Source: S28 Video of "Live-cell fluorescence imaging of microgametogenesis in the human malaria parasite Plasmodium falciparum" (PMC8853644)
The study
The authors develop a live widefield fluorescence method to film male gametocytes of P. falciparum (NF54 strain), inside human red blood cells, as they turn into male gametes after activation, and use it to examine what inhibitors do to this process.

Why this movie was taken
It is one of several examples of parasites treated with bortezomib, a proteasome inhibitor (25 µM for 3 h at 37 °C before imaging). Cells were activated by adding them to ookinete medium at room temperature. Magenta is SiR-tubulin (microtubules), green is WGA-488 (red blood cell membrane) and blue is Vybrant DyeCycle Violet (DNA); the colours are taken from the matching figure and sister movies, as this caption does not list them. Single merged panel; each frame is a maximum intensity projection of a z-stack (0.2 µm steps). The file has 6 frames; no clock or scale bar is visible in the frames supplied, and the frame interval and exact time after activation are not stated.

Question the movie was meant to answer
With the proteasome inhibited, how do the microtubules, DNA and host red blood cell of an activated male gametocyte look, and do they change over the recording?

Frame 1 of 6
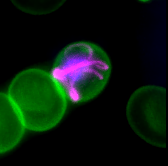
A male gametocyte of *P. falciparum* sits inside a human red blood cell, poised to become up to eight flagellated gametes. Known from other work, a temperature drop and xanthurenic acid trigger three rapid genome replications. At the same time, spindles form in the nucleus and axonemes grow from basal bodies in the cytoplasm, coiling around the nucleus [PMC8789139]. The parasite rounds up, breaks out of its host and releases motile gametes. Cell-cycle progression usually depends on timed protein destruction, so bortezomib tests whether this sequence can proceed when the proteasome is blocked.

Here the parasite has polymerised microtubules, but they do not form an even set of coils. SiR-tubulin marks a thick bar across the DNA ending in a dense mass at the cell edge, a second short, dense block, and thinner curved strands, one looping beneath the host membrane. Because the bar crosses the DNA it may include a mitotic spindle; the bundles outside the DNA could be abnormal axonemes or, less likely, gametocyte microtubules that were never dismantled. A projection cannot decide. The DNA forms a diffuse central cloud on both sides of the bar with no separated gamete nuclei, though the overlap hides DNA directly beneath the bar and its ploidy is unknown. WGA still outlines the round host cell, so the parasite has probably not escaped, and no free flagella are visible. Whether this is arrest or delay needs later frames.

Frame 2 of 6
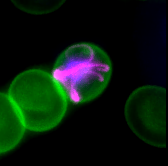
The parasite keeps essentially the same microtubule architecture over this interval, with no visible step toward gamete formation. SiR-tubulin still marks the dense mass beside the neighbouring red cell, the second block, and the loop under the host membrane. The bar across the DNA is slightly more bowed, and the hairpin strand beyond it looks narrower. Changes this small fit slight bending or a tilt of the drifting cell better than new assembly. The strands hold recognisable shapes through the z-stack, which argues against vigorous flagellar beating.

The DNA has not divided into visibly separate nuclei, and WGA still surrounds the parasite, so neither gamete nuclei nor host exit has appeared. A proteasome block could leave proteins that normally must be destroyed in place and so hold the cell here, but this is a guess: the unknown frame interval still allows slow progress. In *P. berghei*, loss of CDC20, an activator of the destruction machinery, also blocks gamete release, but normal axoneme coils still form [PMC3285604]; irregular bundles like these would need a further cause. SiR-tubulin, a taxane-based probe, could stabilise polymer, although parasites in this study's movies without inhibitor grow axonemes and extend flagella with the same stain.

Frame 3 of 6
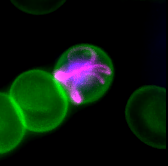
The parasite stays stalled in the same architecture, and only its thin microtubule strands change position. The hairpin near the far host membrane has opened and curves more toward its neighbour, reversing the narrowing noted at frame 2, so that change was bending or tilt, not loss of polymer. The bar and the dense mass at the rim keep their arrangement, as expected if flexible bundles are anchored in a stiffer core. The second block shows a shallow notch on the side facing the DNA, so it may be a bundle folded on itself, not a solid mass. Slow flexing, passive drag as the cell shifts, or a slight rotation could each contribute; none requires axoneme beating. The loop looks slightly broader and grainier, which may be movement during the z-stack or a weaker signal, so it is not good evidence of disassembly.

The DNA is still a diffuse cloud around the bar, with no separate gamete nuclei. WGA forms an unbroken rim, including where both dense tubulin masses meet the host membrane, so no opening is resolved there; a small pore on the upper or lower face could still be lost in the projection. No flagellum extends outside. Persistent arrest is becoming more likely, but slow progress remains possible.

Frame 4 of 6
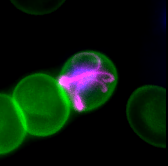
The parasite remains stalled, but its thin microtubule strands keep changing shape while the core holds. The strand pair nearest the far host membrane now bows into a teardrop loop, and the shorter strand beside it ends in a blunt curl. The bar and both dense masses keep their arrangement, although the row of cells swings sideways: the infected cell moves by about an eighth of its own diameter, the next red cell by less, and detached cells stay put. The whole tubulin pattern turns by about three degrees with this swing, as if the parasite were carried passively with its host. That turn does not account for the teardrop, so the strands are probably bending at their less anchored ends, or the cell has also tilted out of plane. Weak axonemal bending is conceivable, but single snapshots at an unknown interval cannot show a beat.

The loop under the host membrane is again a fine, continuous line, so its grainy breadth at frame 3 was probably movement or focus, not disassembly. The DNA stays a diffuse cloud around the bar, with no separate gamete nuclei. WGA still encloses the cell and no flagellum has emerged, so bending is not leading to visible exit.

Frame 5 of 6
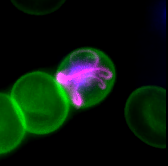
The parasite's microtubule bundles now look like long filaments folded back on themselves inside the confined cell, though the overall arrangement has not advanced. The notch in the second dense block deepens into a dark slot, so the block reads as a narrow loop, and the blunt curl beside the teardrop resolves into a clear hook. The row of cells swings part of the way back in the same interval, so a slight tilt may have exposed these folds as much as any flexing.

Repeated hairpins probably mean that polymer has grown or bent against the host boundary without being laid out as orderly coils around the nucleus. That slightly favours misarranged axonemes over short remnants, but bent gametocyte microtubules remain possible. The DNA is still a diffuse cloud around the bar. The block's tip lies against the host membrane, where WGA stays continuous across it, and no flagellum extends outside, so assembly and exit still appear uncoupled.

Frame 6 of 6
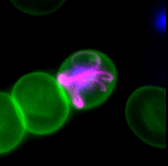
The parasite ends the recording still stalled, with its folded microtubule bundles changing shape slightly but not advancing. The slot in the short, dense bundle remains as a narrow slit, the nearby hook loses its clear opening, and the teardrop loop flattens with its end turned inward. The cell turns about two degrees more as the row swings again, so reversible bending or a slight tilt explains these shifts without polymer turnover. The loop under the host membrane and the DNA are both a little fainter than at the start, while the loop's course is unchanged; bleaching is a likelier cause than disassembly or DNA loss.

The DNA is still a diffuse cloud across the bar, and WGA still surrounds the cell with no flagellum outside. The DNA-positive object at the far edge of the field, faint in the two previous frames and now bright, is drifting or coming into focus from elsewhere; the intact host outline and lack of any tubulin link argue against a gamete nucleus released from this cell.

Across the six frames, microtubules persist while nuclear separation and host exit do not appear. Undegraded regulators may block later steps, but toxicity or probe-stabilised polymer could contribute. Without the interval, a time-matched untreated cell or a DNA measurement, permanent arrest and the replication stage remain unproven.

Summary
Known from other work, an activated male gametocyte replicates its genome three times within minutes while assembling axonemes, then leaves its red blood cell and releases up to eight motile gametes [PMC8789139]. Timed protein destruction probably helps order these steps, and bortezomib blocks it.

At frame 1 the parasite already holds abundant polymerised microtubules: a thick bar across the DNA, two dense masses near the host rim, thin curved strands and a loop under the host membrane. This layout persists through frame 6 while the thin strands bend or tilt. The row of red cells swings by about five degrees, and the tubulin pattern turns with it. The second dense mass is faintly notched early, opens into a narrow loop at frame 5 and keeps a slit at frame 6, suggesting a folded bundle. The DNA stays a diffuse cloud around the bar, WGA outlines the host cell without a resolved gap, and no flagellum emerges. The parasite therefore looks stalled with flexible, persistent polymer. The loop and the DNA fade slightly, probably from bleaching. Elapsed time is unknown, so frame numbers are the only clock.

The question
Partly answered. In this treated cell, SiR-tubulin shows thick, looped and folded bundles rather than even coils around the nucleus. The DNA lies on both sides of the bar without separate gamete nuclei, though DNA directly beneath the bar cannot be read. The host membrane is continuous around the rim, including beside the dense tubulin masses (frames 1–6). Only strand shape changes clearly: the hairpin narrows at frame 2, forms a teardrop at frame 4 and turns inward at frame 6, while the slot in the dense mass is deep at frame 5. Nuclear separation, beating and host exit are not seen. In the study's movies without inhibitor, one parasite with the same stains lays down axonemes inside its host (S4) and another has lost its WGA outline and extends a flagellum (S7), so the probe alone does not prevent these steps. A second bortezomib-treated cell (S27) also stays inside an intact WGA outline with little change. Without a known interval, matched times or measured DNA content, these cells cannot show that proteasome inhibition caused the stall or that it is permanent. A pore on the upper or lower face could be lost in the projection.

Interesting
First, the microtubules turn back in hairpins, clearest in frames 4–5. Axonemes may have lengthened in confinement without proper coiling; bent gametocyte microtubules are an alternative. In *P. berghei*, loss of CDC20, an activator of protein destruction, blocks gamete release but leaves axonemes coiled normally [PMC3285604], so folding here may need a separate cause. Confidence is moderate for folding, low for identity. Expansion microscopy with basal body and axoneme markers would test this.

Second, the tubulin is lopsided: the densest mass stays at the host rim beside the neighbouring red cell, with the bar running from it. The treated cell in S27 also concentrates tubulin at one side, whereas the early parasite in S4 has a bar with a focus at each end, as expected of a spindle. Organising centres may have failed to separate, or bundle ends may simply overlap in projection. Confidence is low to moderate. Centrin and kinetochore labels, viewed as separate z-slices with and without bortezomib, would distinguish these.

Third, the infected cell stays attached to its neighbour through a flattened contact while the row swings (frames 1–6). The parasite may alter host adhesion, but the next two red cells share a similar contact, and WGA itself has been reported to make red cells more adhesive, although low doses did not clump them [PMC4194377]. Persistence is clear; parasite involvement is doubtful. Imaging without WGA and comparing uninfected pairs would test it.

